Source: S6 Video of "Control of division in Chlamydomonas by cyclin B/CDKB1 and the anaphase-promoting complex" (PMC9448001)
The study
The authors use long-term single-cell time-lapse microscopy of wild-type and temperature-sensitive mutant cells to study cell-cycle regulators and microtubule structures. Chlamydomonas normally grows large, then divides several times in quick succession inside the mother cell wall.

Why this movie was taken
It shows cells carrying cycb1-5, a temperature-sensitive mutation in the only cyclin B gene, and expressing EB1-mNeonGreen, which binds the plus ends of growing microtubules. Left panel: brightfield. Right panel: same cells, EB1-mNeonGreen in yellow and chloroplast autofluorescence in blue. Cells sit on agarose; a single focal plane was imaged every 3 min with a 63X objective. Movies with this method were made at about 33.3°C, the restrictive temperature. The file has 300 frames, about 15 h if each is one time point. A small frame/time stamp is printed at upper left but is hard to read. Axis numbers appear to be pixels; no labelled scale bar.

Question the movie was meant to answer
How do the EB1 signal and the cells' appearance behave over time when cyclin B function is disrupted?

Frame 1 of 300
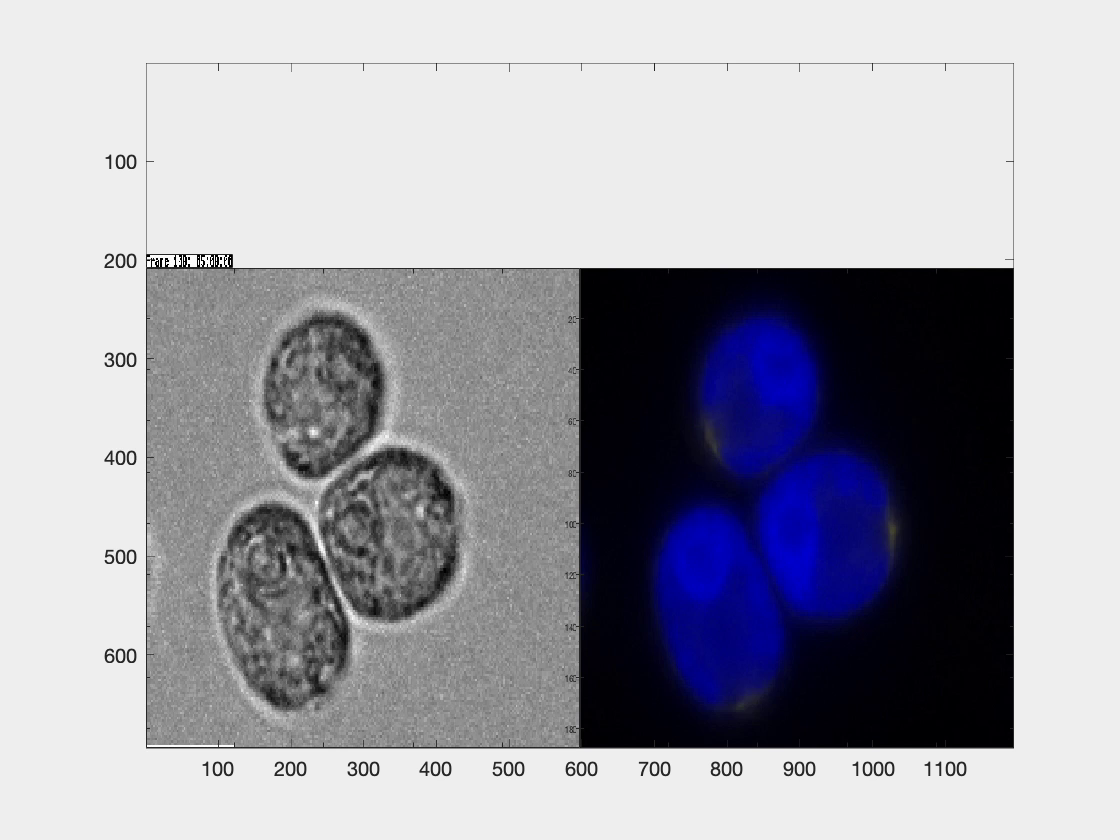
These three Chlamydomonas cells are in interphase, each still one undivided, polarised unit in its own wall. A cup-shaped chloroplast fills the base of each cell, and its autofluorescence dims around the pyrenoid, the Rubisco-rich carbon-fixing body that brightfield shows as a ring, most clearly in the two lower cells. The weakly autofluorescent region beyond the cup holds cytoplasm and probably the nucleus. EB1-mNeonGreen gathers as a faint crescent at the pole opposite the pyrenoid. That is the anterior end, where basal bodies are known to nucleate the microtubules that run back beneath the cortex, so plus ends are probably growing from there. None of the cells shows a spindle-like EB1 structure or a furrow.

Normally such a cell grows many-fold, then alternates rapid rounds of DNA replication, mitosis and cleavage. EB1 leaves the anterior pole, marks the spindle and then the microtubules along the cleavage furrow, and the daughters hatch from the mother wall. Cyclin B, with its CDK partner, is expected to drive mitotic entry. At about 33°C cycb1-5 should lose that activity, so the movie asks which microtubule changes still occur without it. The stamp seems to read about 5 h, so the cells may already have spent hours at this temperature.

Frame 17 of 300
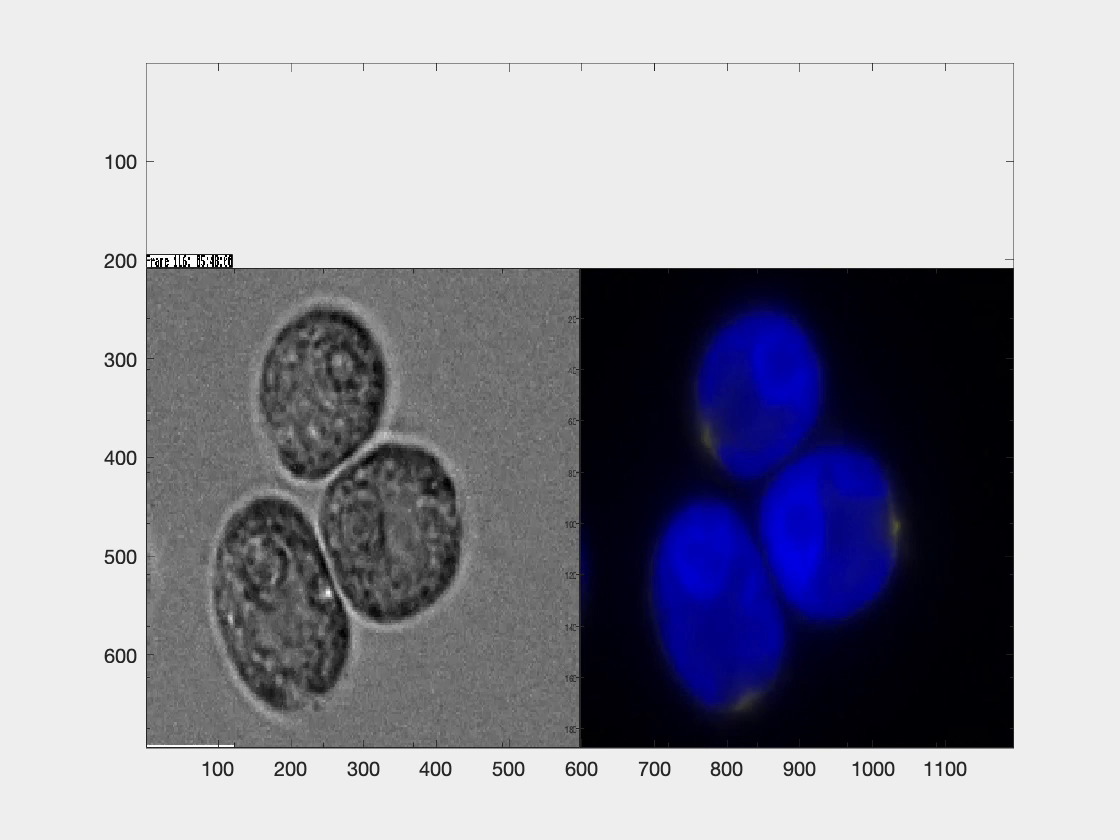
The cells are still growing in interphase, and none has started to divide. All three keep their polarity, with the pyrenoid at the base and EB1 at the opposite, anterior pole. Each cell outline and its chloroplast widen slightly together, most clearly in the upper cell, so growth probably continues, as expected if losing cyclin B blocks mitosis rather than photosynthesis and biosynthesis.

EB1-mNeonGreen stays at the anterior cortex, tightening to a spot in the right-hand cell by the end. That persistence suggests the basal-body region is still supporting plus-end growth; the small change in shape could be microtubule turnover or focus. No EB1 moves inward to form a spindle-like structure. The lower-left cell shows a pale nick beside its EB1 patch, but it varies and does not advance into the cell, so I would not call it a furrow yet.

The stamp appears to advance from about 5:00 to 5:48, supporting 3 min per frame and an earlier, unshown period of recording.

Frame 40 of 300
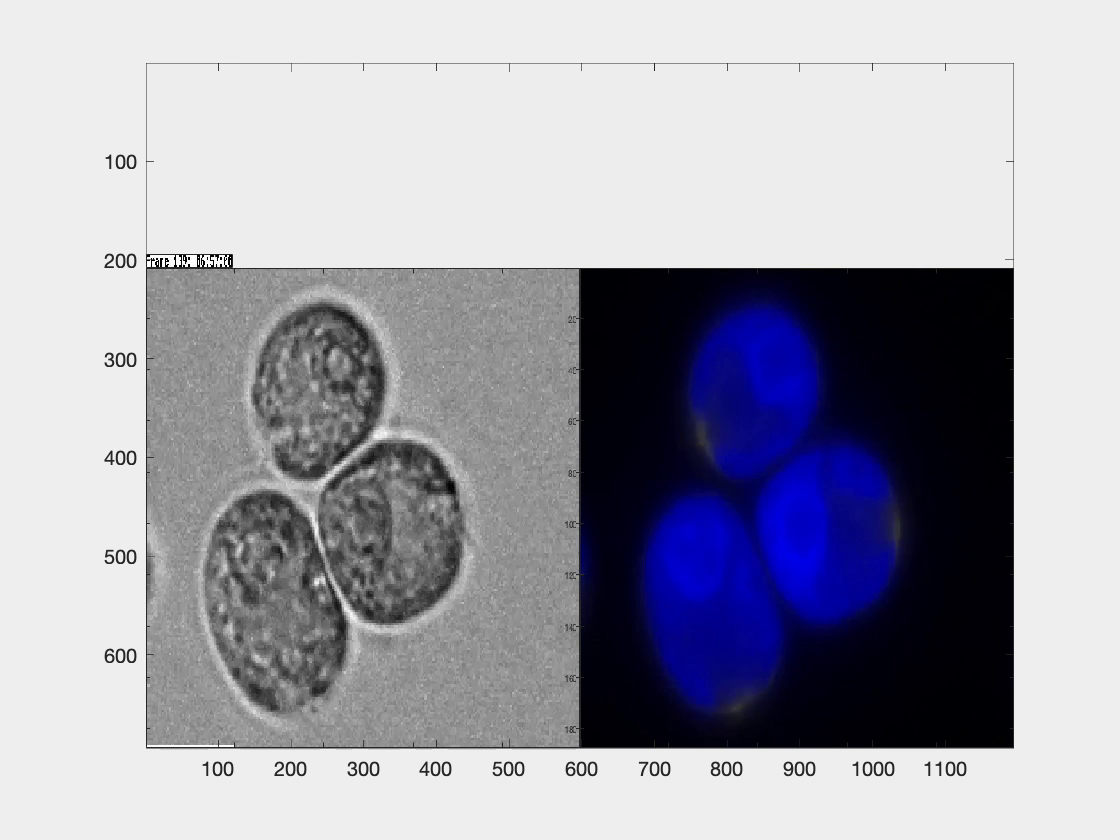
The cells remain in a growing interphase state through about 6 h 57 min on the stamp, with no sign of mitosis or cleavage. The upper and lower-left cells are slightly larger in outline and chloroplast area. The right-hand cell, pressed against both neighbours, changes less. Each keeps one basal pyrenoid and an undivided chloroplast, so carbon fixation is probably still feeding growth while division waits.

EB1-mNeonGreen stays on the anterior cortex throughout. In the right-hand cell the earlier spot is a low crescent again, and in the upper cell EB1 lies as a short band along the cortex. This supports turnover of plus ends around a stable basal-body region, or small focus shifts, rather than a step toward division.

The lower-left cell's nick has not deepened, which weakens the furrow reading; a similar small pale notch near the upper cell's EB1 band also comes and goes. The cells may simply not have reached their division time, so this interval cannot yet be called a cyclin B arrest.

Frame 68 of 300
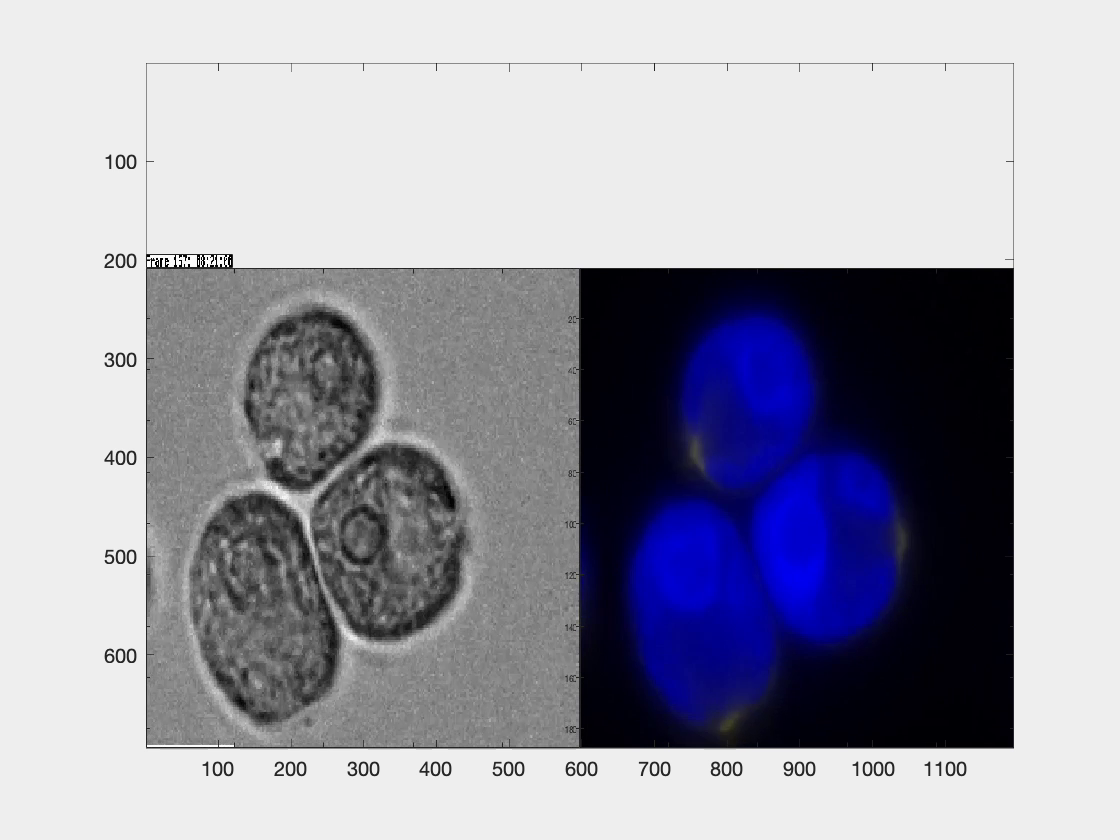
The cells are still growing in an undivided, interphase-like state at about 8 h 21 min on the stamp. The right-hand cell, which lagged earlier, now widens and lengthens, and the lower-left cell also enlarges a little. Each keeps one pyrenoid at the base of an undivided chloroplast, so biosynthesis continues without mitosis or cleavage.

EB1-mNeonGreen holds its anterior position and becomes somewhat more compact and stronger in the upper and lower-left cells over the last half hour or so. More plus ends may be growing near the basal bodies, though a small focus shift could do the same. No spindle-like structure appears. EB1 vanishes from all three cells together for one moment midway and then returns, which points to a missed exposure rather than microtubule collapse.

A pale spot persists beside the upper cell's EB1 patch. Contractile vacuoles lie in this anterior region in Chlamydomonas, so it could be one of them; an early notch remains possible, but nothing advances inward.

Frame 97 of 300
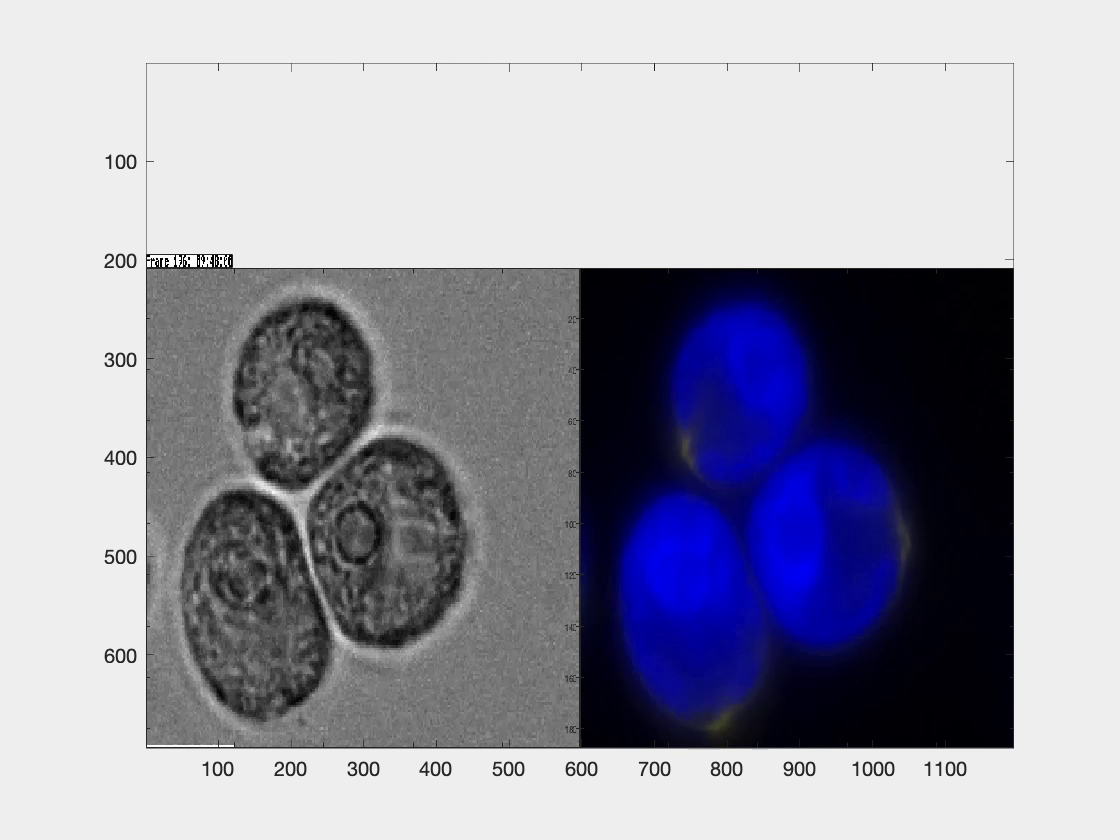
The cells are still undivided and in an interphase-like state at about 9 h 48 min on the stamp, but they have begun to build larger anterior microtubule arrays. EB1-mNeonGreen roughly doubles in the right-hand cell and rises by about half in the lower-left one, while the upper cell gains little. In the right-hand cell the patch lengthens along the cortex and a very faint haze reaches inward from it. More plus ends are probably growing from the basal-body region, though more reporter per cell could also brighten it. No spindle-like structure forms.

Growth continues, by about a tenth in the right-hand cell's outline and less in the others, and every cell keeps one basal pyrenoid and one chloroplast.

Inside the right-hand cell, the region between pyrenoid and anterior pole becomes clearer in brightfield and its autofluorescence dims, so the cup stands out more sharply. The upper cell shows a similar pale central zone. This is where the nucleus normally sits, so nucleus and cytoplasm may be taking up more of the imaged plane; focus could contribute.

A bright spot beside the right-hand cell's EB1 patch appears and then fades without cutting inward, which favours contractile vacuoles over an early furrow for these pale anterior spots.

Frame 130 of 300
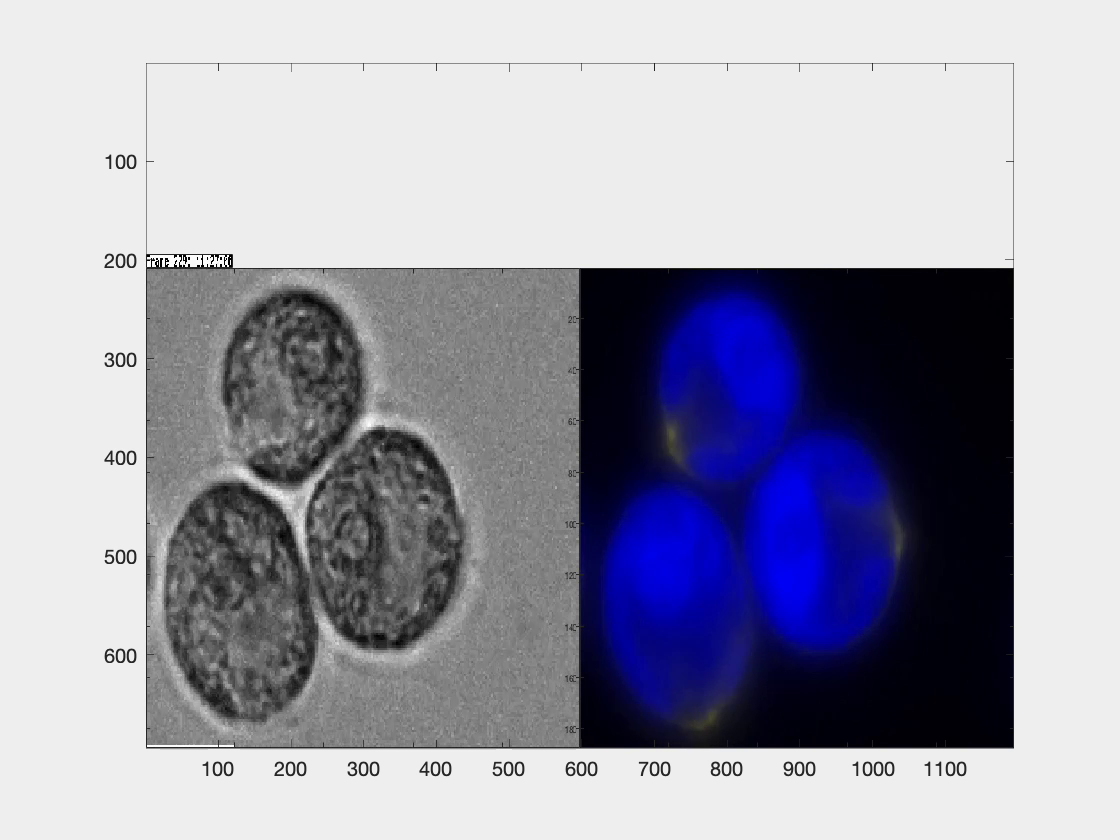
The cells remain undivided at about 11 h 27 min on the stamp, and their microtubule arrays are spreading. In the right-hand cell, a faint EB1-mNeonGreen streak now reaches inward from the anterior patch along the edge of the chloroplast. It is recognisable for roughly the last hour of the interval, although its strength varies. The lower-left cell gains a weak EB1 haze along the flank beside its patch, and the upper cell's cortical patch becomes brighter. Total EB1 signal about doubles in the upper cell and rises by half or more in the other two.

Plus ends are probably growing in greater number and farther from the basal-body region. This could be an extended interphase array or the beginning of pre-division reorganisation; neither a bipolar spindle nor an advancing furrow is visible.

The pale region between chloroplast and anterior pole stays clear in the right-hand cell, and a similar one emerges in the lower-left cell, probably nucleus and cytoplasm, with some contribution from focus. Outlines grow by only about 5 to 8%. Each cell still has one chloroplast, so no cell has yet begun cleaving.

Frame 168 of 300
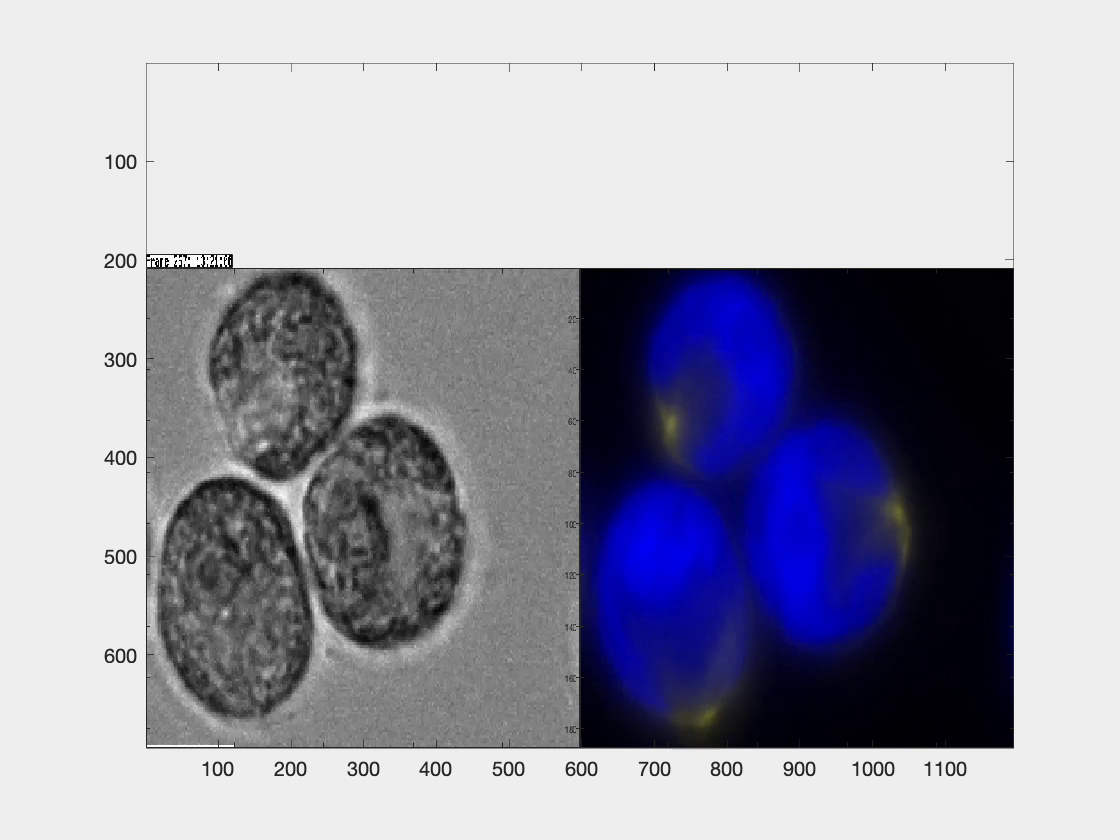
The cells still show neither a spindle nor a completed cleavage by about 13 h 21 min on the stamp, yet plus-end growth at the anterior pole is increasing in all three. In the upper cell, EB1-mNeonGreen concentrates into a brighter focus with short arms, slightly inside the cell edge by the end. In the right-hand cell, total EB1 signal about doubles as the patch broadens and faint streaks run inward beside the chloroplast. The lower-left cell keeps its form of patch plus flank haze, but the signal rises by about half and covers more of the anterior end.

This looks like more microtubules growing from the basal-body region, probably a pre-division array that fails to become a spindle. The companion wild-type movie shows similar inward streaks for only about half an hour before a spindle replaces them; here the right-hand cell has shown them on and off for nearly three hours. That favours a stall, although commitment to division is not directly visible here.

The upper cell's pale central region expands as its chloroplast opens into a clearer cup, probably around the nucleus. A pale nick near the right-hand cell's EB1 patch comes and goes without advancing. Growth is now slight.

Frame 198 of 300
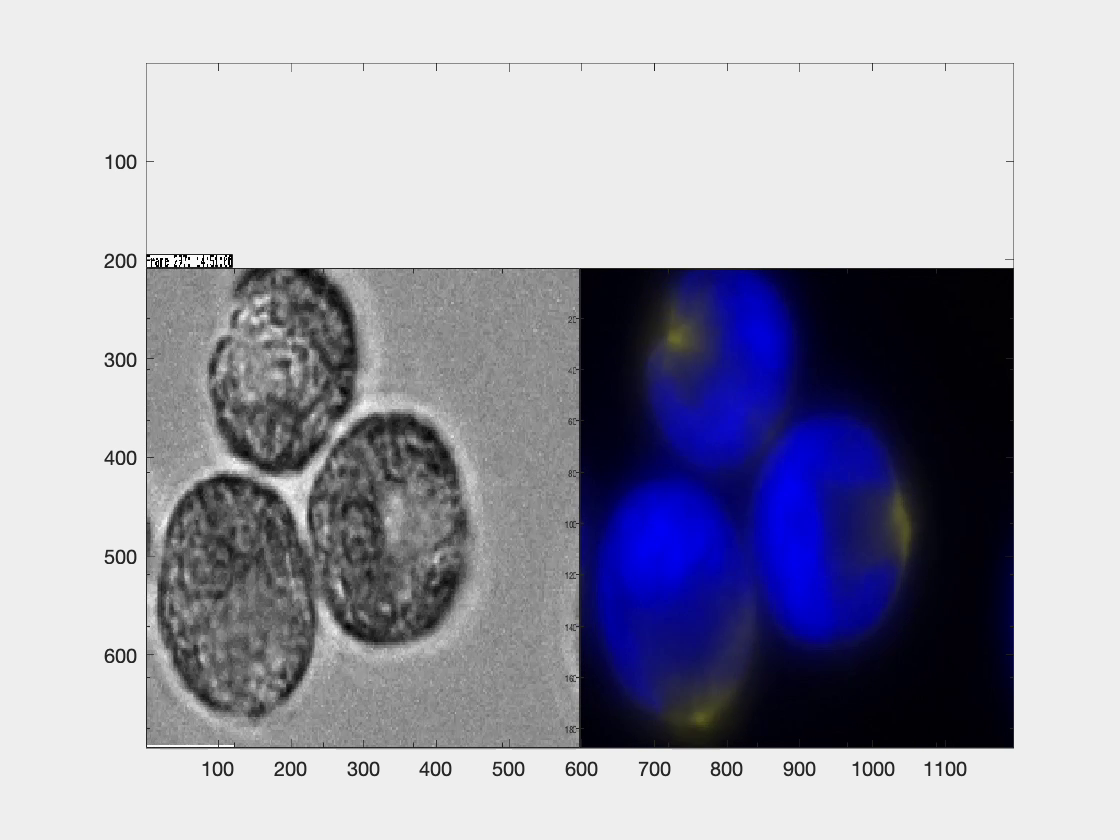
The upper cell is turning its anterior pole around inside the colony, with no visible spindle. Its EB1-mNeonGreen focus travels roughly a quarter turn along one flank, about half of that in the last ten minutes or so, while the outline shifts much less. The chloroplast opening turns with it, so the protoplast is probably rotating within its wall. Wild-type protoplasts are known to rotate by 90 degrees before their first cleavage (PMC3273483), so this may be pre-division behaviour, but rolling of the whole cell could look the same.

By about 14 h 51 min on the stamp, a notch is clear in both the brightfield outline and the chloroplast signal beside the EB1 focus. Chlamydomonas furrows do begin on one side of the cell, so this could be an attempted furrow. However, it is shallow and moves with the EB1 focus, and in the companion wild-type movie a similar anterior notch sits beside EB1 for more than an hour before any spindle. It is therefore more safely read as an indentation of the anterior pole, brought into profile by the turn.

The right-hand cell keeps a broad anterior EB1 patch, with a rounder pale zone that is probably its nucleus, and its edge nick remains inconsistent. The lower-left cell keeps its anterior crescent. None of the three has split.

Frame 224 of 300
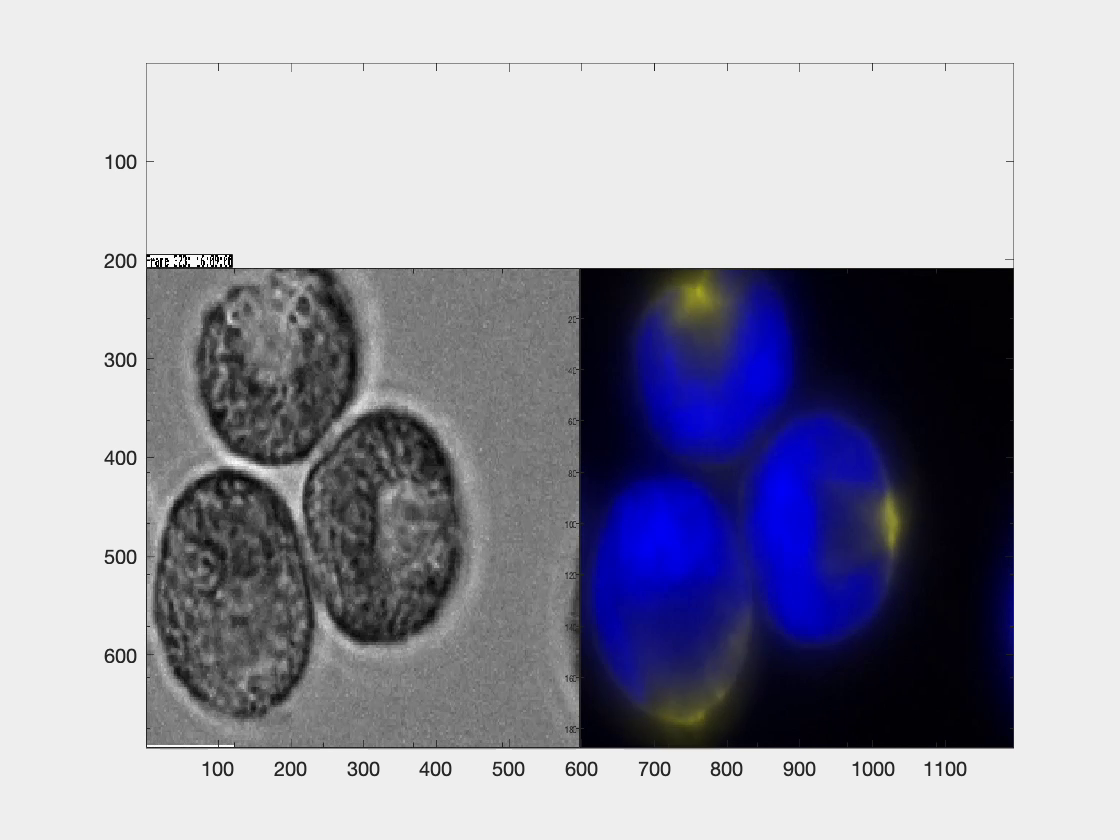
The cells are building stronger EB1 arrays at their anterior poles, but still form no visible spindle and do not cleave by about 16 h 09 min on the stamp. Early in the interval the upper cell's EB1-mNeonGreen focus finishes its move from the flank to the cell's upper end; it then stays there and brightens, with a haze spreading inward. Its chloroplast opening turns with it, so the cell or its protoplast has probably kept reorienting. A faint EB1 haze also appears at that cell's opposite end.

The right-hand patch tightens into a bright cone at the cortex, with faint arms inward along the pale, probably nuclear zone. The lower-left patch broadens and brightens into a crescent. Total EB1 signal rises about 1.6-fold in each cell, so plus-end growth near the basal bodies probably increases without conversion to a spindle, consistent with lost cyclin B activity. Because the three rise together, a shared focus or exposure change could add to it.

The upper cell's notch travels with its EB1 focus to the new anterior position and does not deepen, which supports an anterior indentation rather than a furrow; the image edge later partly hides it. Small round bodies beside that site are probably contractile vacuoles.

